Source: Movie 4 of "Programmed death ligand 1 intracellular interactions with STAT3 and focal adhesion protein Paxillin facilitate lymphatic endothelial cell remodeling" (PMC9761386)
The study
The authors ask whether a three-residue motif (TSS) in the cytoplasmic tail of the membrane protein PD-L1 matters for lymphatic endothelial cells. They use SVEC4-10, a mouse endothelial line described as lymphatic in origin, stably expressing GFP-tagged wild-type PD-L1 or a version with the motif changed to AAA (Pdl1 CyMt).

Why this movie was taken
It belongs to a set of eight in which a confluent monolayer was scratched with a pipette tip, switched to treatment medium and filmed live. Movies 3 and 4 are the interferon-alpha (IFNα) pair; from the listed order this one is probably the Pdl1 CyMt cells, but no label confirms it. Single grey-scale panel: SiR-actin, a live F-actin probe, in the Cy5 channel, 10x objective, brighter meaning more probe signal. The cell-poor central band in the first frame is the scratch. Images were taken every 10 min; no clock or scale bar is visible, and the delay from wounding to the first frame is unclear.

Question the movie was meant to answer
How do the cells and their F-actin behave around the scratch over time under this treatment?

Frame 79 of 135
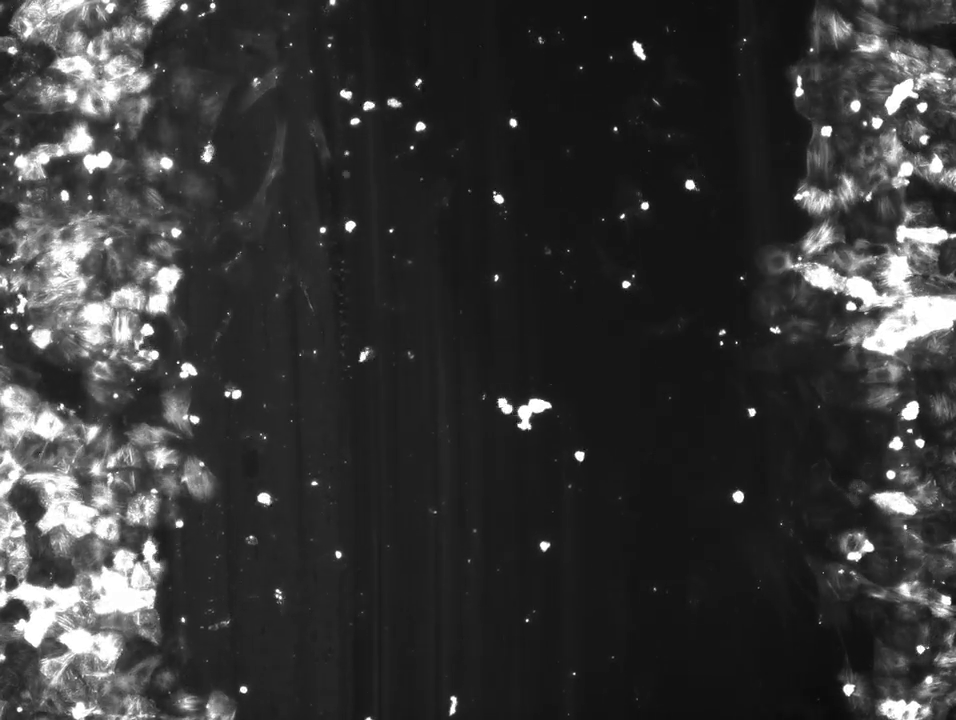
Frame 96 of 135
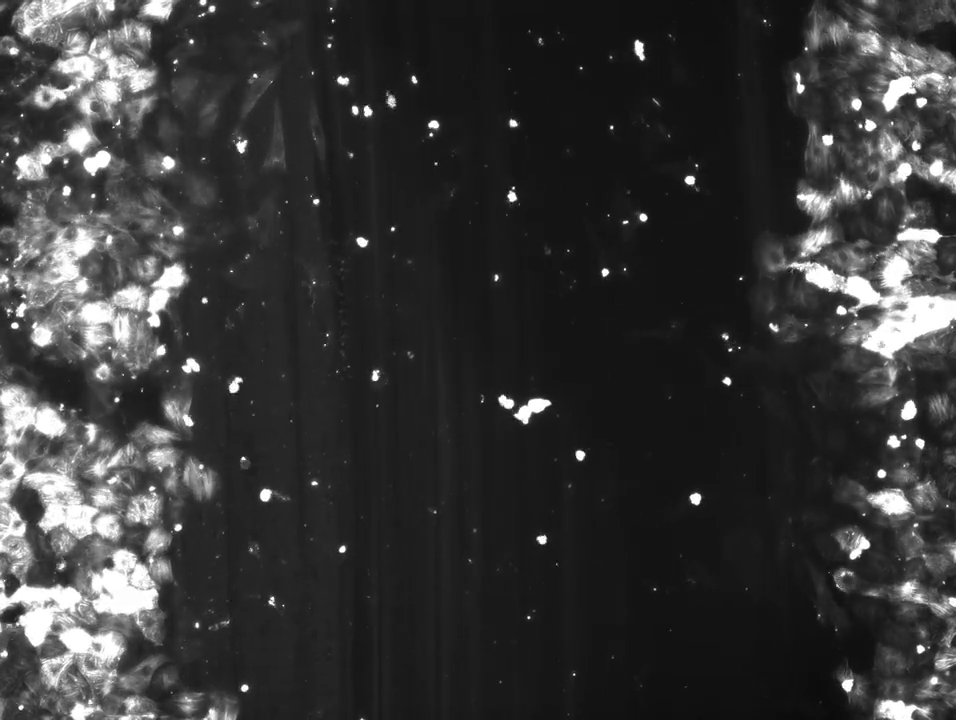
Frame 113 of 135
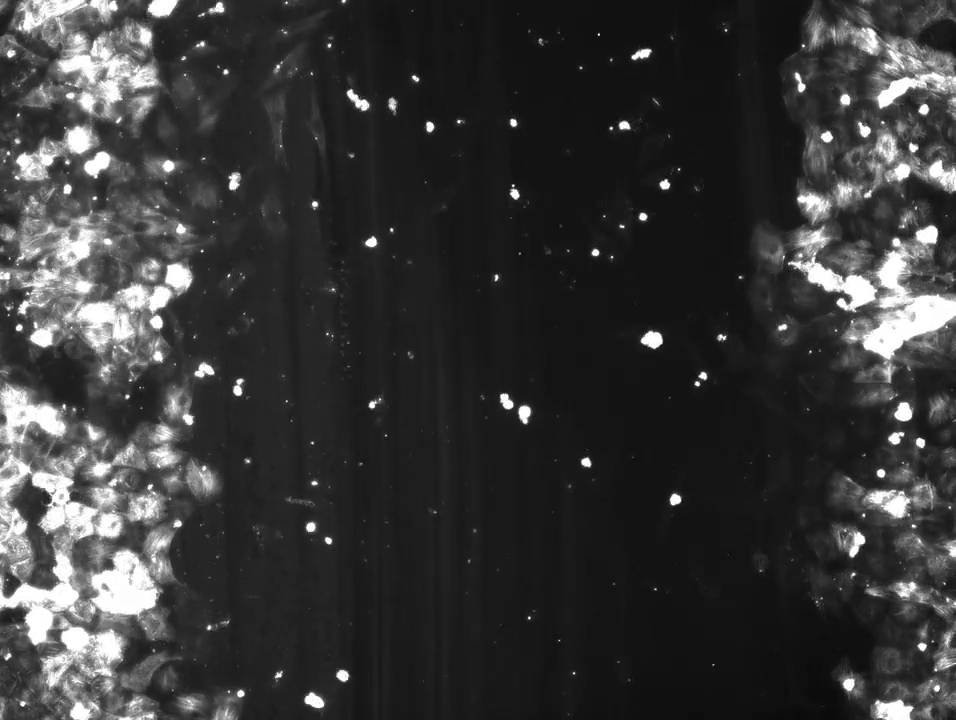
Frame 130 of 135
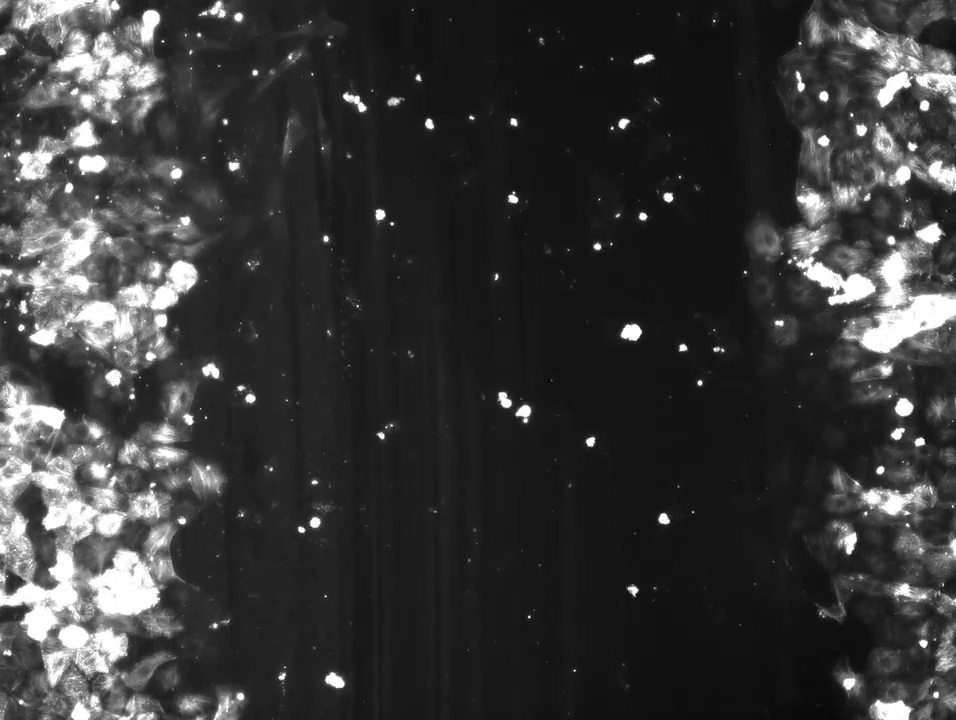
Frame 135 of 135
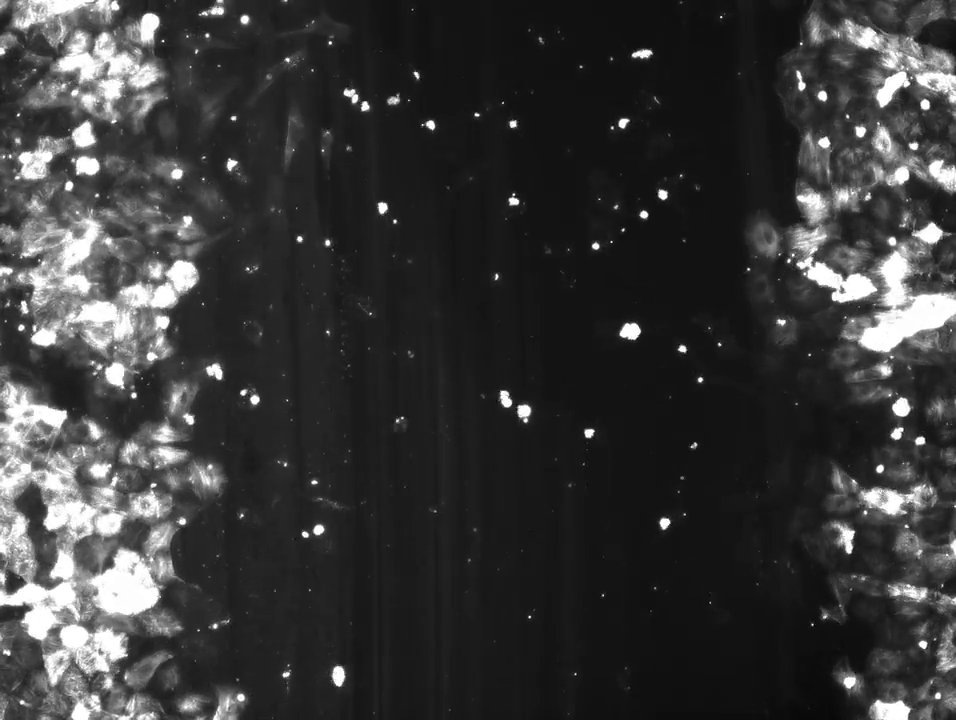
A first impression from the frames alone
A nearly invisible cell may crawl across the gap, first beside a compact body and then apart from it. Frames: a slowly shifting compact body acquires a faint speckled tail on its gap side (about frames 89-108), and both creep away from the front. From frame 112 a speckled streak lies ahead of the compact bodies, and it keeps moving deeper into the gap to the end. Its long axis lies across the scratch, unlike the spindles higher up, which lie along it. Inference: the tail and streak are one probe-poor cell that moves persistently toward the opposite side, perhaps towing and then releasing the body. If so, single cells can polarise across this wound, and what fails is collective advance. This would qualify the notes' statement that isolated cells do not cross.

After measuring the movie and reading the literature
A dim cell crawls a little, beside debris
In the scratch wound one barely visible object, most likely a lone cell, stays beside a bright body for about nine hours, separates and creeps on, but it had moved the other way first and ends only about a quarter of the way across.

First, what could not be tested. There is no nuclear or membrane label, no formal persistence test, no count of all dim objects and no test of who pulls whom. Supplemental Fig. 3D,E, the most relevant panels, could not be displayed. The claim is about one tracked object.

A wound closes when its sheet edge advances together; stray cells can also leave it. The first reader suspected that one nearly invisible cell was crossing this wound, towing and then releasing a body.

The pixels support the core. The speckled tail of frames 83-110 becomes the free streak of frames 112-135. The streak stands 20-27 grey levels above background, lies within 17 degrees of the cross-scratch axis, and shortens and stretches again. The field stays still within 1.6 px, and the 26 repeated frames were removed.

The earlier history weakens the interpretation. A dim ring was present at frames 38-43, before the bright body appeared beside it. So the body is probably stuck debris, and the tail was not newly grown. Both then shifted together for about 9 hours: first away from the gap (dim object from x 282 at frame 20 to 255 at frame 67), then into it (329 at frame 135). Gapward steps were 38% in frames 18-60, 55% in frames 60-85 and about 34 of 40 afterwards. One run, picked after viewing, does not show directed migration. It ends roughly a quarter of the way across, at about 12 um/h on an inferred scale. Release looks passive: the body jumps about 20 px between frames 109 and 110, and another loose body arrives by frame 112.

Contact followed by separation was seen again in 1 of 5 other movies: Movie 2, frames 86-112, about 3 h near or in contact, with no dragging shown. A close look at part of Movie 8 did not show it. Dim speckled objects were seen by eye in Movies 2 and 8, uncertain in 6, and not seen in 1 and 3. Gap brightness differs, so no link to mutation or interferon is claimed. Movies 5 and 7 were not opened.

The paper already reports that mutant cells more often leave the edge and migrate independently with poor coordination (legend). Paxillin-null fibroblasts similarly keep speed but lose persistence, and amoebae carry stuck cargo. The reader's biological point is therefore the authors' own. What remains is a small detail: two contact-and-separation events between a dim object and a bright body.

Seen: one continuous, shape-changing, moving object that precedes and outlasts its contact with the body. Inferred: that it is an intact cell. Untested: towing, release, cause and directedness.

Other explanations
1. Loose debris moved by flow. FOR: free bodies drift and jump, including this body at frames 109-110. AGAINST: the dim object's extension, rounding and re-extension, and slow motion beside fixed dots. 0.08.
2. The bright body is the cell's rounded soma and the tail its process. FOR: joint motion about 9 h. AGAINST: separate ring before contact, streak persisting after separation (1 event each). 0.07.
3. Motile anucleate fragment or dying remnant. FOR: speckled, dim, no nucleus. AGAINST: about 40-55 um long and active for hours. Not excluded, 0.15.
4. Directed persistent crossing. FOR: 34/40 and 17/19 gapward steps. AGAINST: 38% and 55% gapward earlier in the same object; interval chosen after viewing; N = 1; stops about a quarter across. 0.15.
5. Drift, repeats or compression: registration, fixed dot and de-duplication argue against. 0.02.

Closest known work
Nearest: PMC9761386 (source, opened): lone CyMt cells migrating ahead of the edge with less coordination. Same behaviour and assay. Left as new: only the detail that a probe-poor object sits with, and separates from, a bright body (2 events).
PMC3237434 (opened): paxillin-null fibroblasts at scrape wounds keep speed but lose directional persistence; different cell and direct paxillin loss.
PMC6364505 (opened): motile Dictyostelium pick up and carry stuck micro-objects by unspecific adhesion; same physical idea, different organism, cargo transport demonstrated there and not here.
Not opened (listing only): PMC8064576, PMC4776176, PMC3511387.

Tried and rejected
The first automatic track merged the streak with body halos (area up to 352 px); rerun with a masked window. A script in a check returned pictures but no numbers. The cross-movie range map was dominated by bright bodies and front edges and gave no usable count. A genotype comparison was dropped because median gap brightness is 18 in Movies 1 and 3 and 37-44 in Movies 2, 6 and 8. Close zoom of Movie 8 did not show a repeat. Searches found no closer endothelial wound case. Withdrawn from my first draft: '11 hours' of contact (9 h), 'for hours' and dragging in Movie 2 (about 3 h near or in contact, dragging not shown).

